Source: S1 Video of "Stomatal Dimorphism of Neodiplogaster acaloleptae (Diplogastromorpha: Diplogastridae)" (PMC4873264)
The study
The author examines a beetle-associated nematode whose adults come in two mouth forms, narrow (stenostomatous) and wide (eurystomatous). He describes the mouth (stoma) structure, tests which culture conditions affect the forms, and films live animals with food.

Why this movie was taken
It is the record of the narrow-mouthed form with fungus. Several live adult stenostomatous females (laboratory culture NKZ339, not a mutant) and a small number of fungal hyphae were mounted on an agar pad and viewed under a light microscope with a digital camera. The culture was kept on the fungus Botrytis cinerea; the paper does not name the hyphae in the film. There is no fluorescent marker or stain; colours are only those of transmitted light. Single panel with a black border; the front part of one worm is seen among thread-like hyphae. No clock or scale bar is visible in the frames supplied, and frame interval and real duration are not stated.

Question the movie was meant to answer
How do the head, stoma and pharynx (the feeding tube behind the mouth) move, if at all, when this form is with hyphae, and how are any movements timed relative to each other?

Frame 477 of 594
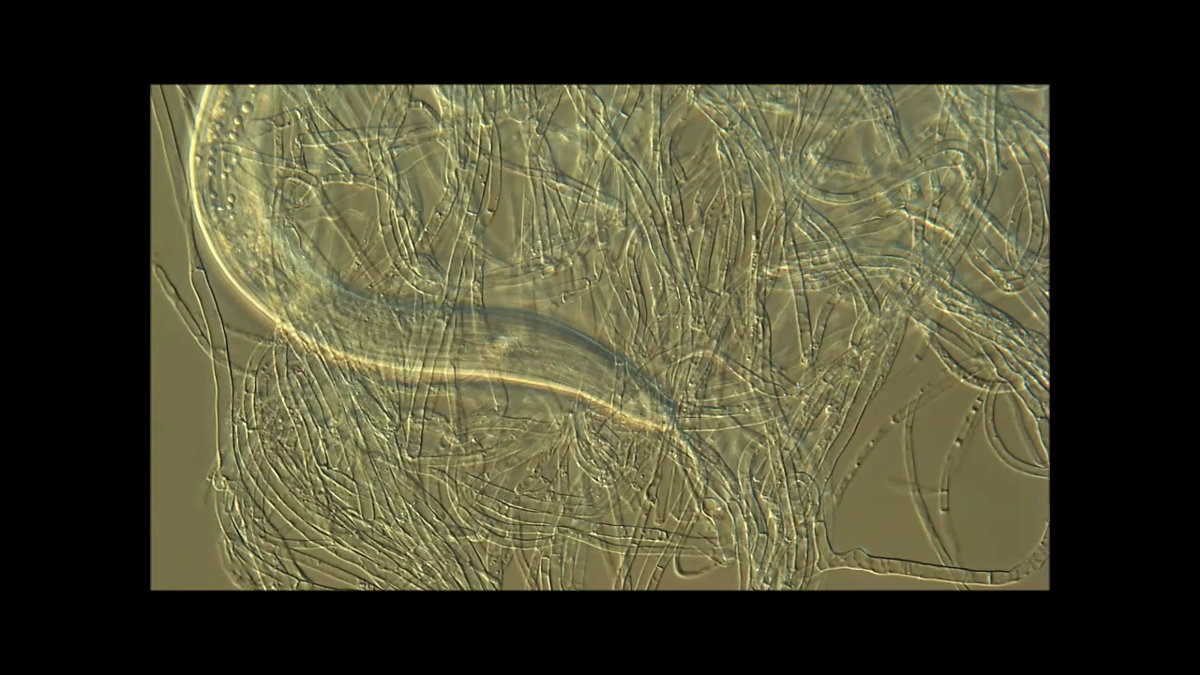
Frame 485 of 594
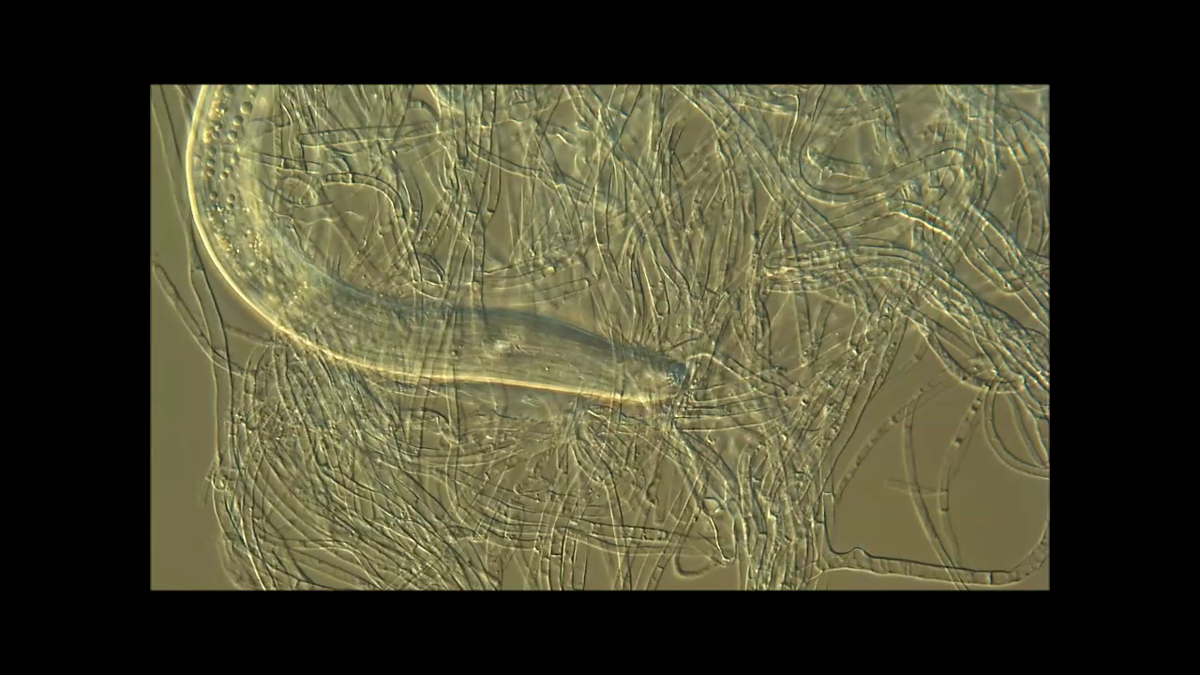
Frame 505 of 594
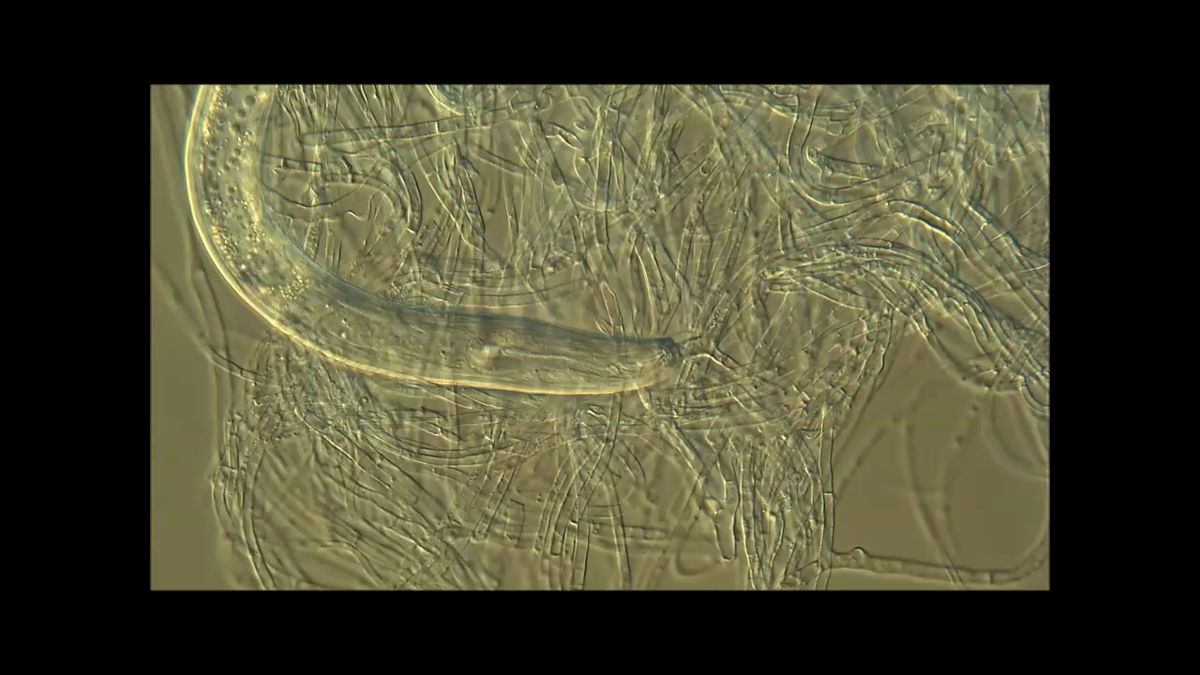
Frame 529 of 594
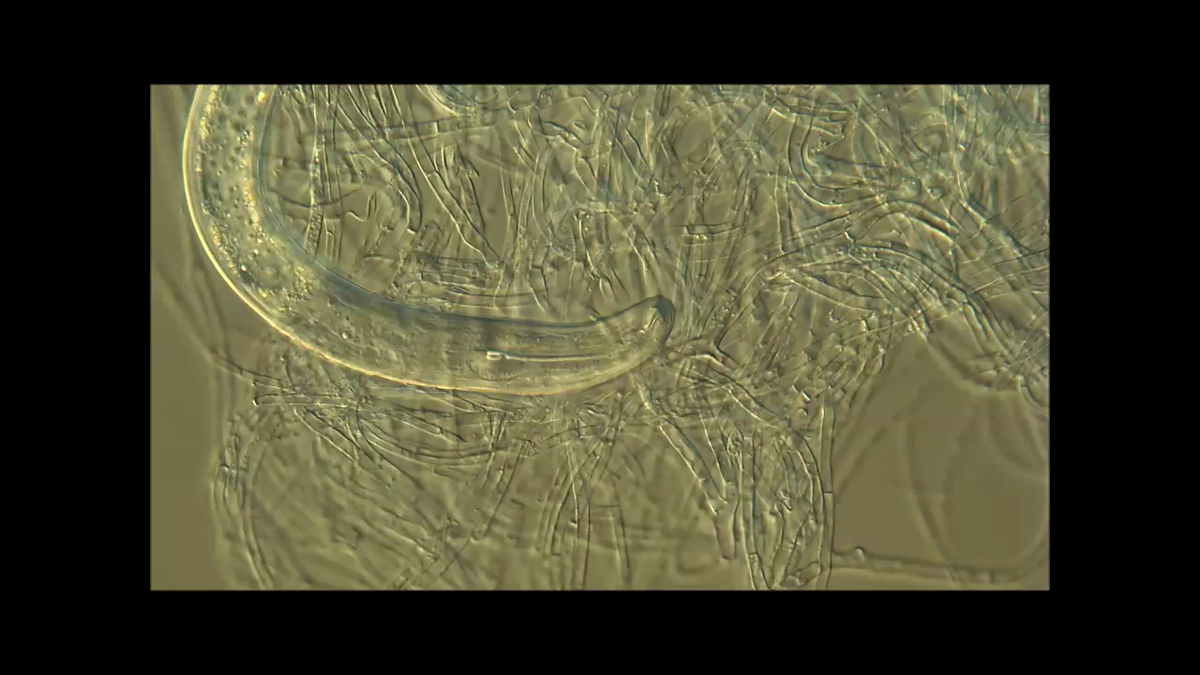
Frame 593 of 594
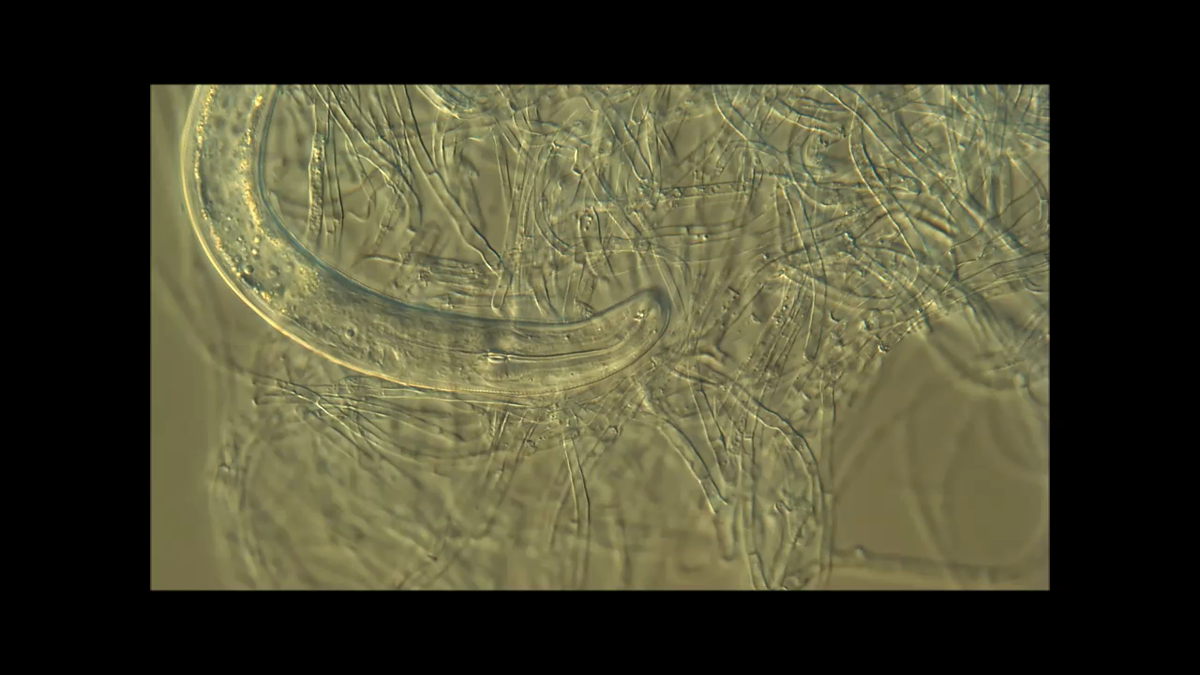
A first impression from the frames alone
Weak stoma strokes with little bulb opening precede a full bout. Seen in the notes: near 527 and 535 the stoma pieces move toward the lips and back with hardly any bulb opening. At 543 the bulb suddenly opens fully and repeated pumping follows. The head had been settled for some time, whereas bout 3 began within about a frame of arrival. Inference: the stoma stroke may be partly separable from suction, and the delay may be time needed to breach or test a wall before fluid is available. This would be a work-then-drink sequence.

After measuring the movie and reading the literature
Mouth strokes with small gulps before full pumping
A fungus-feeding nematode twice pushed its mouthparts forward while its pump opened only slightly, and then opened the pump fully at nearly the same mouth position; in a second film such small-gulp strokes also come after full gulps, so they cannot be taken as a sign of wall-cutting before drinking.

The cause of these strokes cannot be tested in the films: no wall breach or fluid is visible, and there is no contact-free control. What can be tested is whether the strokes exist, and whether they mark the start of feeding.

They exist. In this worm the mouthparts (stoma) moved forward about 1.8 px at 527 and 3.6 px at 535, while the bulb, the pump behind them, widened from about 8 to 10.6 and 10 px. A third advance by 542 ran into a full opening, 16.6 px at 543 and 19.4 by 545 (images). The bulb does move in the weak strokes, in the same frames; only the size differs. Stoma position is almost equal at 535 and 543. Hyphae are still and there is no focus step between these frames.

The bout from 545 to 582 then pumps with the stoma apparently held forward, moving 1.3 px or less. The paper describes this for nematode food only. The head turned and refocused over 543-555, so projection may contribute.

Are the two parts independent? My first answer, from a correlation of -0.25 in the dead-nematode film, did not survive. With head motion removed and other bulb measures, the correlation was +0.57 or +0.46. I withdraw independence. What remains is a count: of 6 large strokes, 4 had small openings and 2 full ones. A large stroke is therefore not enough for a full opening; but both full openings came with large strokes and none of 8 smaller strokes had one, so stroke size may still matter. Every stoma peak had some bulb opening.

Do weak strokes mark work before drinking? The order fits at 527, 535, 543, and before both full openings in the second film. Against it, weak strokes also follow full ones there (164-207, 240-259). In the first film 0 of 2 earlier bouts that can be judged began weakly: large opening at 20, and at 60 after a closed bulb from 41 to 58; the third is too blurred. The dead nematode may already have been open, so this weakens the reading without excluding it.

The likeliest account is variable pump opening around an ordinary stroke. The source paper reports coordination and draws no amplitudes (Fig 3); Pristionchus mutants already show tooth and pump can separate. This is a small addition from one worm and one bout. Dye-loaded intact and pre-cut hyphae, filmed in focus, would decide.

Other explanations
1. Work-then-drink: weak strokes cut, the first full gulp marks the breach (about 20%). For: 527, 535, then 543; in S2 140 and 149 before 159, and 220 before 235. Against: in S2 weak strokes follow full ones (240, 247, 259 after 235; 164-207 after 159); S1 bout 1 opens with a large gulp at 20 (about 17 px), bout 2 with 60-62 (about 18 px) after a flat 7.4-8.0 at 41-58. But S2 is dead nematode, possibly already open, so it does not test a fungal wall; and these earlier S1 sites may have been easy to breach. Not excluded.
2. Stroke size drives bulb size above a threshold (about 8%). For: positive correlations in checks. Against: 4 of 6 large S2 strokes small; 535 vs 543.
3. Passive load: blocked mouth limits opening (about 4%). Not testable here.
4. Focus, projection or codec (about 3%). Against: no focus step between 535 and 543; bulb and stoma change together.
A head shift of a few px begins about 542-544, so full pumping may follow a new contact; not separable from any of these.

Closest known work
PMC4873264 (source, opened): nearest. Same animals and films; coordination, and held-stoma pumping on nematode food. New here: measured small versus full openings at like stoma position, and apparent held-stoma pumping in one fungal bout.
PMC5677172 (opened by passages): Pristionchus pacificus tooth and pharynx run 1:1 in wild-type predation; coordination is lost in serotonin-deficient mutants. Same: tooth and pump can separate. Differs: timing in a predator, not opening size on hyphae.
PMC8022940 (search opening only): serotonin receptors in feeding modes.
Searches for stylet probing against bulb pumping in fungal feeders gave no matching paper. Probing before ingestion in stylet-bearing nematodes is recalled from memory only.

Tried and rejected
Claim of no link between stroke and opening: rejected after checks. Brightest-spot stoma tracking: jumps between spots. Half-level height and outer-edge height: unreliable in S1; the latter's S2 values, including small late events 129, 287, 291, are not relied on. Difference-image opening: mixes bulb sliding with opening. A check height is itself biased: closed bulbs read about 17 px, above its 15.9 baseline, so small openings are classed by the images, not by that number. S1 bout 3 (about 207-238) out of focus. S3 bulb not measurable. No clock; no seconds claimed.

